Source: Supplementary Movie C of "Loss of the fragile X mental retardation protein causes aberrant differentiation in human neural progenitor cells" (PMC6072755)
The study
The authors knock out FMR1, the gene for FMRP, in a male human iPSC line (TIG114), derive neural progenitors from knockout and parental cells, and compare their gene expression, differentiation and neuronal activity. They also test the protein kinase inhibitor LX7101.

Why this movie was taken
It is one of four calcium-imaging movies (A to D) of neural spheroids, made by letting progenitors aggregate in 96-well plates without EGF and basic FGF and with the γ-secretase inhibitor DAPT. Wild-type and knockout spheroids were compared, with knockout spheroids also differentiated in 10 µM LX7101. The available text does not say which genotype or treatment movie C shows. It is a single green-channel view; green is taken to be the calcium signal (rising calcium is used as a proxy for neuronal firing), but the indicator is not named. Frame interval, duration and scale are not given.

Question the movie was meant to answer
Do cells in this spheroid show spontaneous calcium changes, and if so how many, where and how often?

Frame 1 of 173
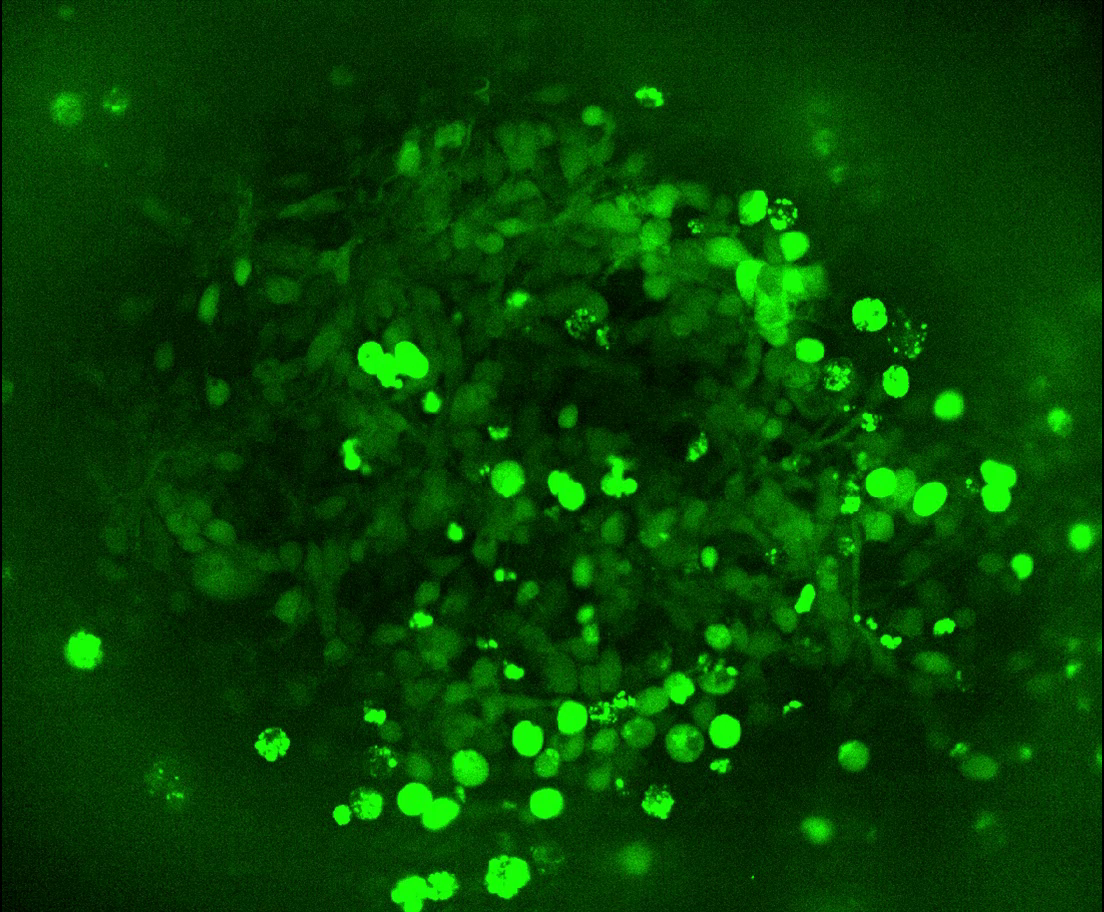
This spheroid is a mixed tissue of neural progenitors and their differentiating progeny: withdrawing EGF and FGF removes the drive to proliferate, and DAPT blocks Notch cleavage, which in other neural cultures pushes progenitors toward neurons. Young neurons keep resting cytosolic calcium near 100 nM using pumps and exchangers; depolarization opens voltage-gated channels and calcium rises quickly, then clears over seconds. Progenitors and glia can also release calcium from the ER, usually more slowly, so a transient alone does not prove firing. FMRP normally binds mRNAs and restrains translation of many synaptic and channel proteins, so its loss could alter excitability, though this spheroid's genotype is not stated.

At this first time point most cells in the tissue are dim, packed, rounded or elongated somata, consistent with low resting calcium, and a few thin processes run between them, probably neurites. The very bright, smooth round cells and the speckled or fragmented bodies, concentrated along one flank and the lower margin, are probably stressed or dying cells and debris with calcium overload or trapped, compartmentalized dye. A moderately bright cluster at the upper flank could be active or simply better loaded. One frame cannot separate these; only cells that brighten and recover will count as active.

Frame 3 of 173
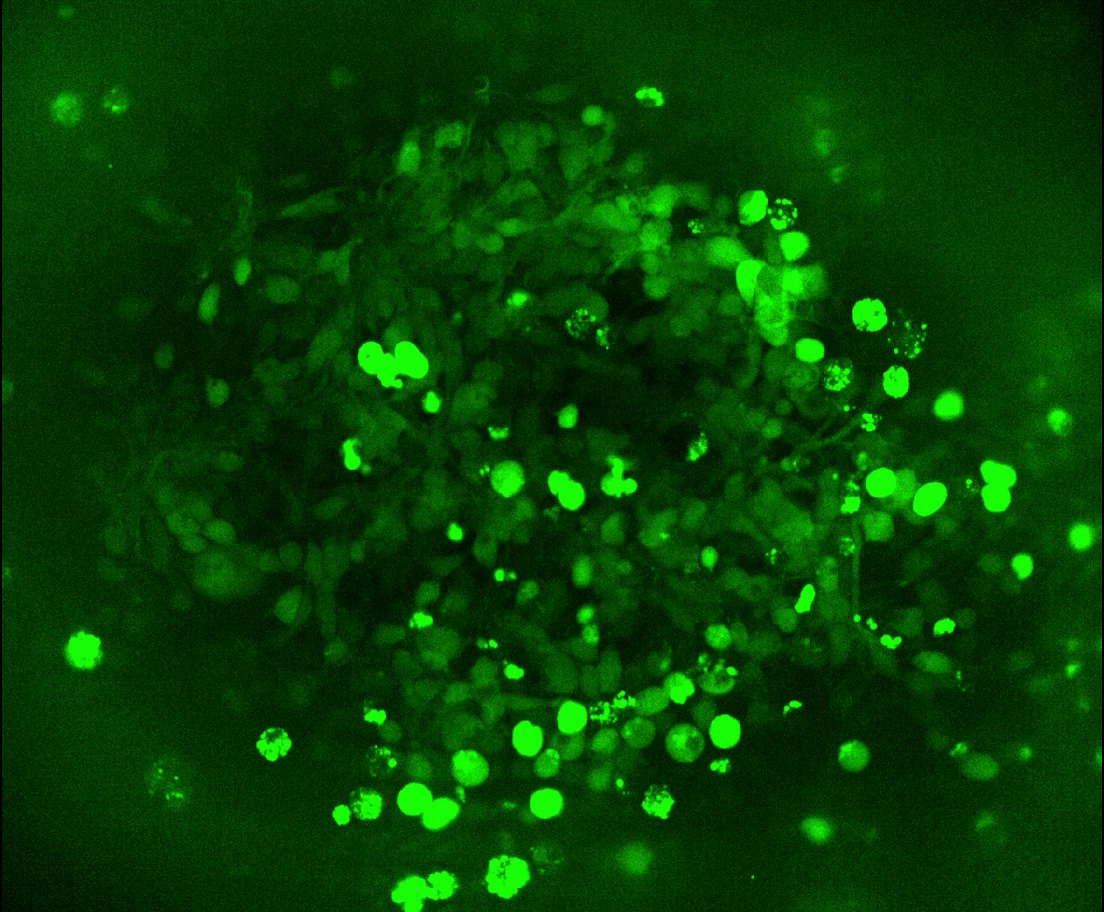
One small, compact cell in the spheroid's interior, just above the group of very bright rounded cells at its centre, has probably begun a calcium transient. Its soma was only moderately bright at the first time point and is now clearly brighter throughout, while its shape and position are unchanged, which argues against the cell moving into focus. Its immediate neighbours stay dim, so the rise looks confined to one cell rather than spreading as a wave or a synchronized network burst. Entry through voltage-gated channels after spontaneous depolarization would fit a young neuron, but ER release is also possible. Without a frame interval, the speed of the rise cannot separate them, and recovery has yet to be seen.

Most other cells hold their resting level. The very bright round and speckled bodies also stay steady, which fits the earlier reading of damaged cells or trapped dye, though two time points are too few to settle it.

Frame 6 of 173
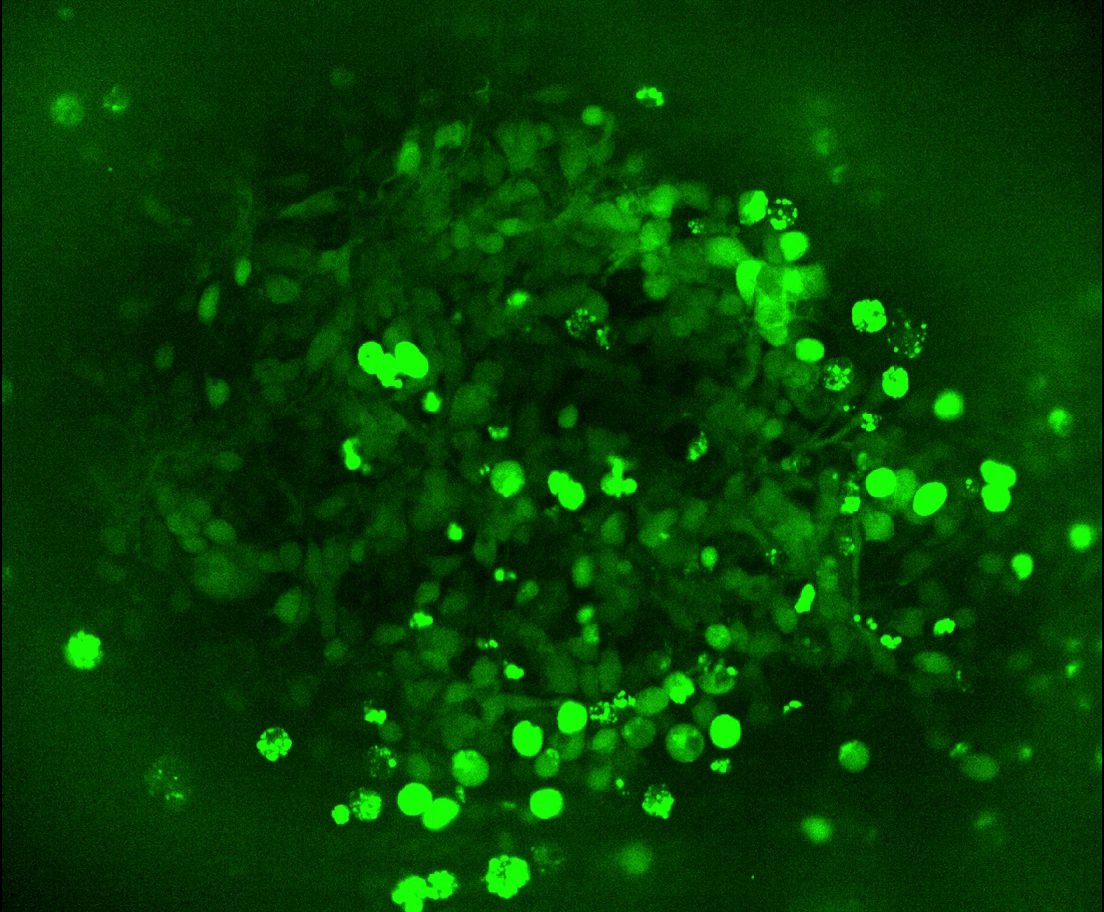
The interior cell that brightened earlier is now clearing its calcium, which makes it this spheroid's first convincing active cell. Its soma fades step by step over these three frames and has lost a little over half of its peak signal, in the same place and with the same outline, which makes drift or a moving cell unlikely. That fits a calcium load being removed, probably by plasma-membrane pumps, sodium-calcium exchange and uptake into the ER, with slow release of calcium from the indicator perhaps stretching the decay. The soma was already about four times brighter than the surrounding tissue at the first time point, so the event had probably begun before the recording and its rise time is unknown. A young neuron's depolarization fits, but ER release is not excluded.

No neighbour brightens as this cell recovers, so there is no sign that its activity recruited nearby cells. The very bright round and speckled bodies show no transient. Those that are not saturated have already lost several percent of their signal, as bleaching or dye leakage would produce, rather than signalling.

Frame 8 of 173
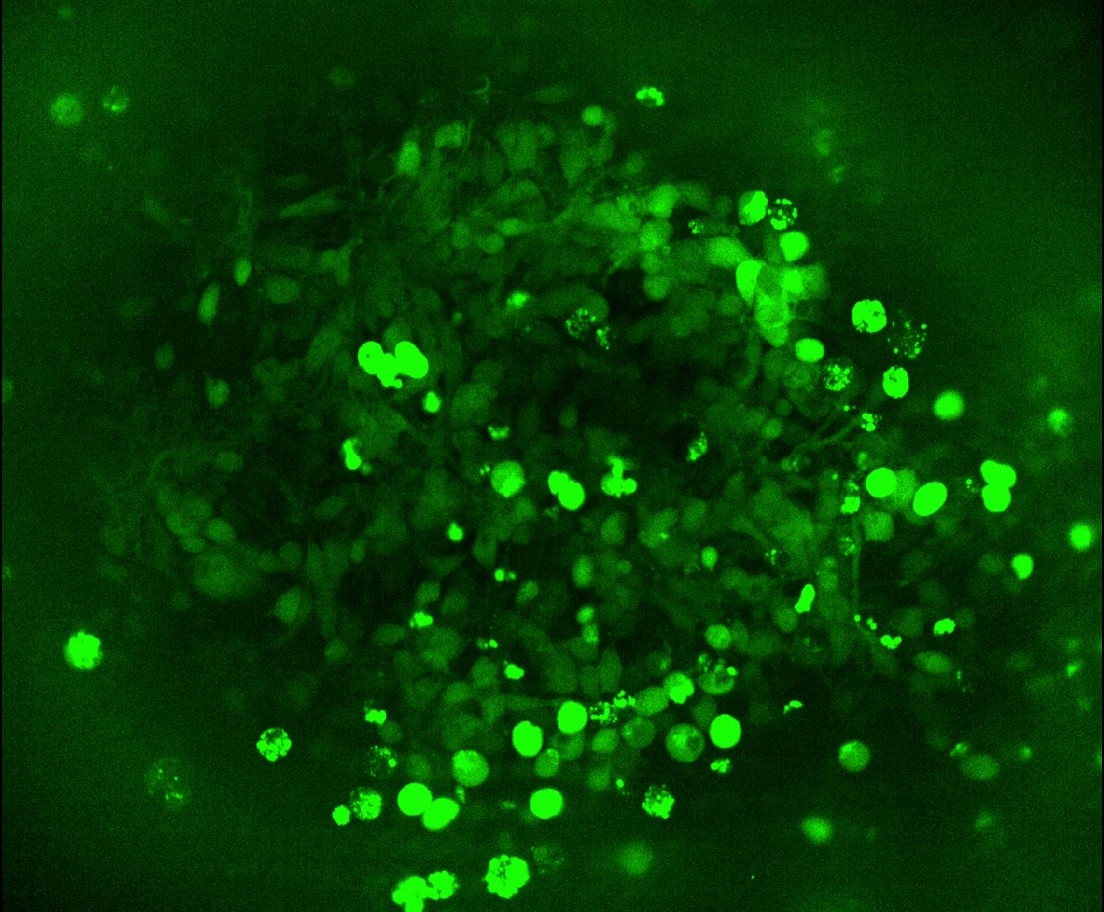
The active interior cell has cleared most of its calcium: its soma is down to about a third of its peak brightness, though still roughly twice as bright as the tissue around it, and it has not moved. Pumps and exchangers have therefore brought cytosolic calcium most of the way back toward rest, as expected of a healthy cell and unlike the persistently bright rounded bodies. Because the cell is now well below its brightness at the first time point, that moderate level was not its true baseline; the recording started with calcium already elevated, so the full rise time is uncertain.

No other cell shows a clear rise. So far this is one isolated transient with no sign of follow-on activity in adjacent cells, and whether it will repeat, as intermittent firing might, is still open.

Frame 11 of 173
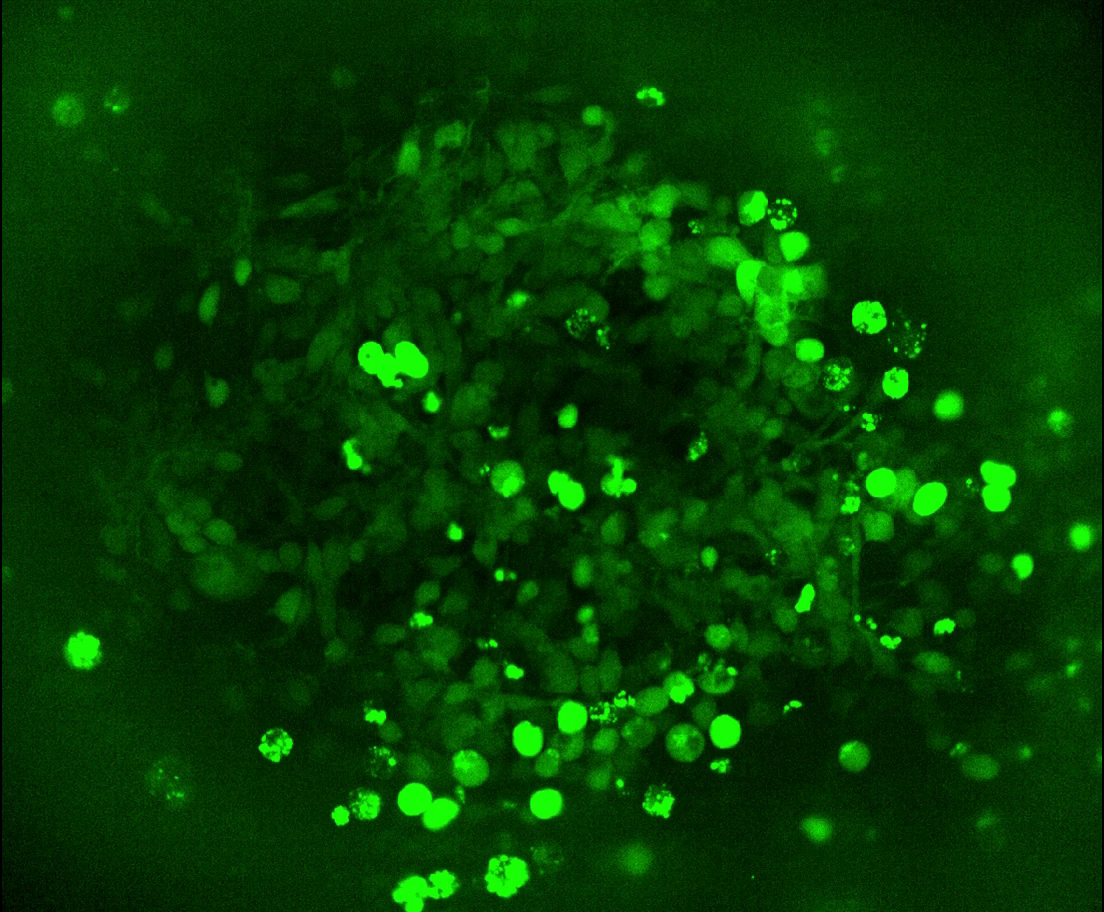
The same interior cell is firing a second calcium transient, so its activity is repetitive. Its soma had cleared about four fifths of the first load, then roughly doubled in brightness within a single frame and climbed to a full-sized peak by the current one, in the same place and with the same outline. New calcium entered before the cell had quite reached rest, yet the steepness of this rise is better established than the first. Fast onset, slower clearance and recurrence eight frames after the first peak fit a young neuron depolarizing spontaneously and admitting calcium through voltage-gated channels. Repeated IP3-driven ER release could also recur this way, and without a frame interval the two remain unresolved.

The dim cells around it stay at rest, so the drive is probably intrinsic or comes from input reaching this cell alone. The upper-flank cluster shows no rise during this event. The damaged-looking bodies are slowly losing signal, some by as much as a fifth since the start, without any transient.

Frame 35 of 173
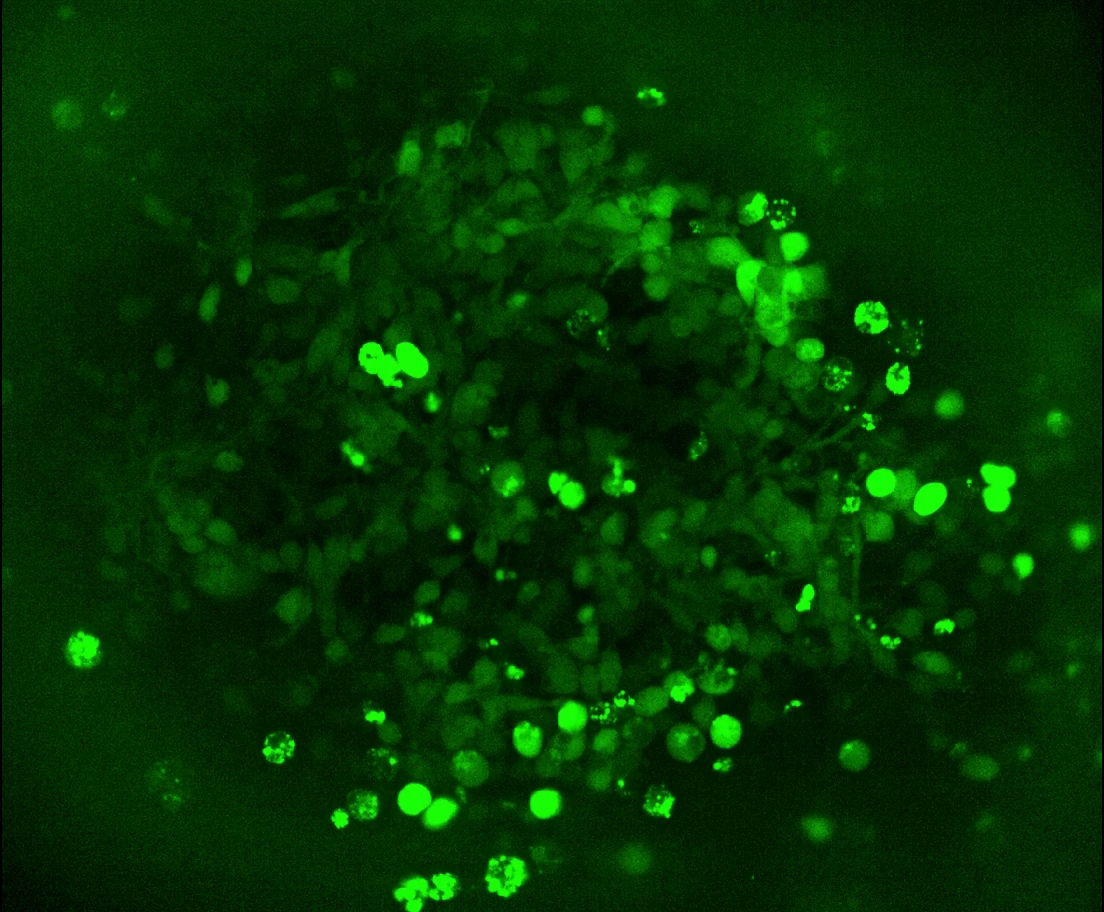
The interior cell has returned to rest, fired once more and recovered again, so its activity is sustained. It reached resting brightness about eight frames after its second peak and stayed quiet, then brightened over about two frames to a peak eight frames ago and faded by half within three, close to rest within about six. The gap between peaks, sixteen frames against eight before, makes its timing irregular. This stereotyped rise and slower clearance fits intermittent spontaneous depolarization of a young neuron, though repeated ER release remains possible.

It is no longer the only active element. A slender process along the inner margin of the upper-flank cluster rose by about 40% fourteen frames ago and took about twelve frames to clear. On the opposite upper side, the process of a stellate cell rose by about 28% five frames ago and is nearly cleared, and an oval soma on that flank shows a weaker rise. These smaller, slower signals in processes could belong to neurites or to progenitors and glia releasing calcium from the ER. They are scattered and do not start with the interior cell, which argues against a shared network burst.

The damaged-looking bodies and many resting cells are dimmer than before. A slow fade common to so many cells is probably indicator bleaching or dye leakage, not tissue-wide calcium clearance.

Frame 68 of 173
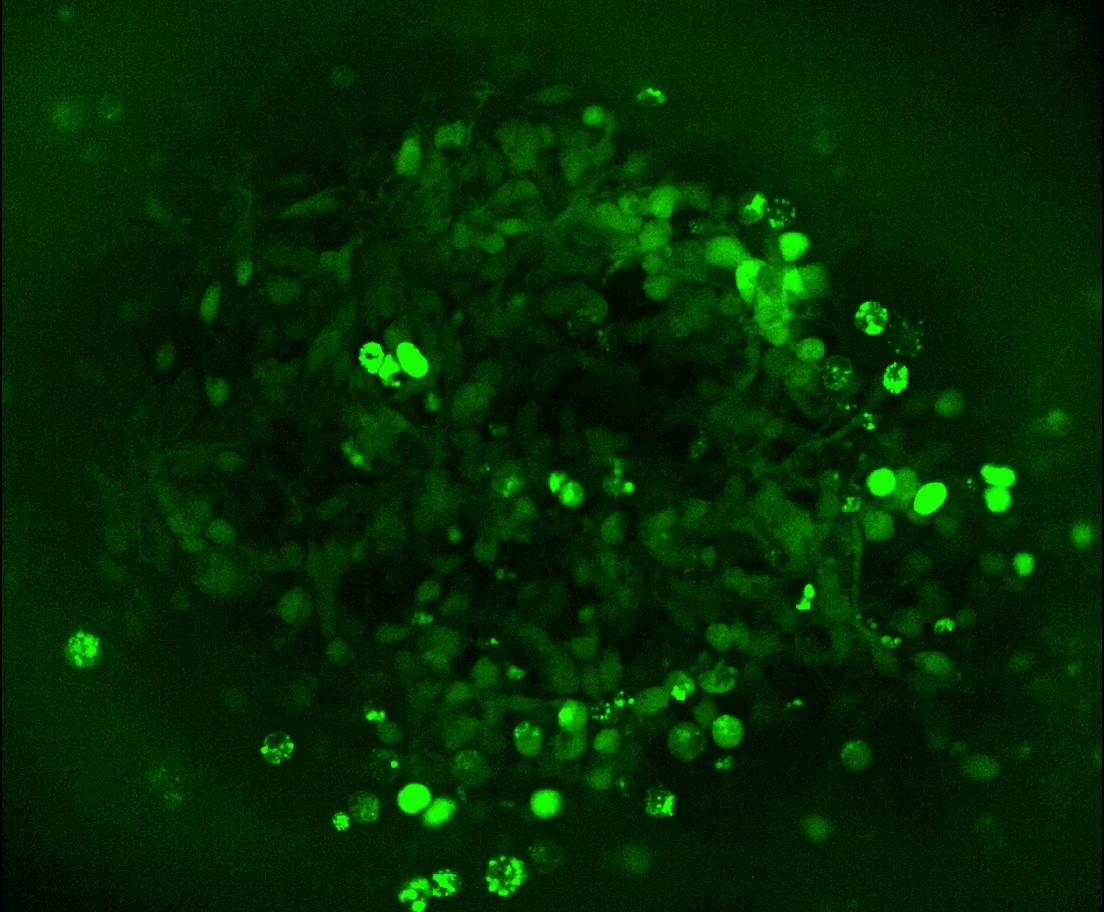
The interior cell has fired two more complete calcium transients, peaking about 21 and 11 frames ago, and has returned to rest after each. Both rose within about a single frame from near rest and cleared over about six frames in the same place, so the cell keeps a calcium gradient it can discharge repeatedly, as a spontaneously depolarizing young neuron would. Their abrupt onsets are well captured, but ER release can also be abrupt.

Other cells have been active too, including in the upper-flank cluster. The slender process along that cluster's inner margin had a second transient of about 50%, and the cluster's outermost cell then brightened by about 55% along its free edge in a single step and recovered over about nine frames. A branched cell near the thin processes on the bright flank roughly doubled its signal in two steps and is only now close to rest, overlapping the interior cell's second event. On the opposite upper side, the stellate cell's process fired again and another thin process rose by about 40%. The slow, stepwise rise in the branched cell looks more like store release or repeated small inputs than one depolarization. The events start at different times, so overlap alone does not show coupling.

The rounded bodies have dimmed further, even the brightest by roughly a fifth, some keeping a bright patch while the rest fades. That unevenness suggests dye leaking through damaged membranes, leaving a trapped fraction behind, in addition to bleaching.

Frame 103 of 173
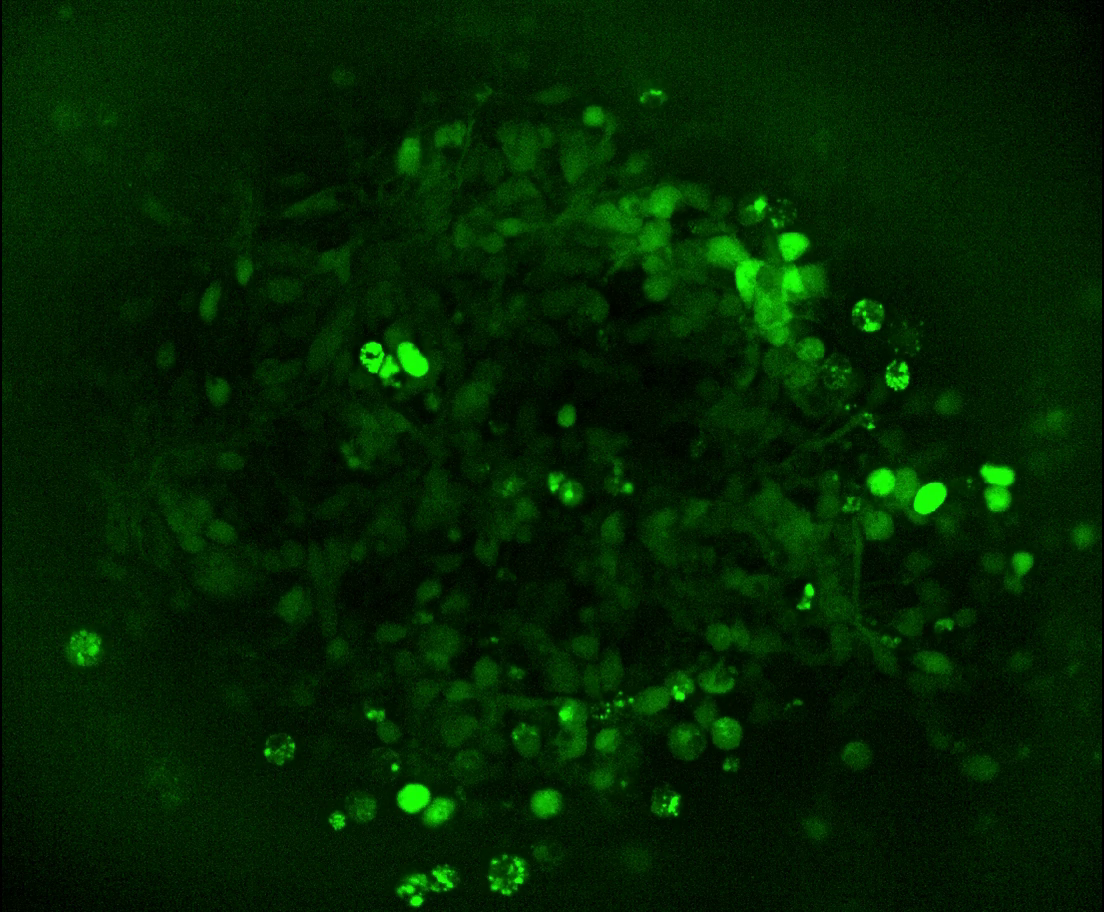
The interior cell is again at the peak of a calcium transient, its third in this interval. Earlier events peaked about 32 and 17 frames ago, each with a near-single-frame onset and clearance over about six frames. The present one began from rest three frames ago and climbed without interruption to its current peak, a slightly slower rise than most. The cell still rises to about five times its resting brightness after the general fade, as it did early on, so it retains working indicator and a full calcium gradient. That regular shape fits a young neuron depolarizing repeatedly, with repeated ER release not excluded.

Another small cell, beside a bright rounded body at the outer flank, has been active more slowly: it rose by about 50% over several frames to a peak seven frames ago and is still above rest. The stellate cell's process on the opposite side also had another brief rise. Such gradual signals fit store release in progenitors or glia better than a single depolarization. None starts together with the interior cell, so activity is scattered rather than synchronized. The upper-flank cluster shows no strong transient in this interval.

The rounded bodies have dimmed further, including some of the brightest ones at the margins. This supports bleaching or dye loss, partly hidden earlier by saturation.

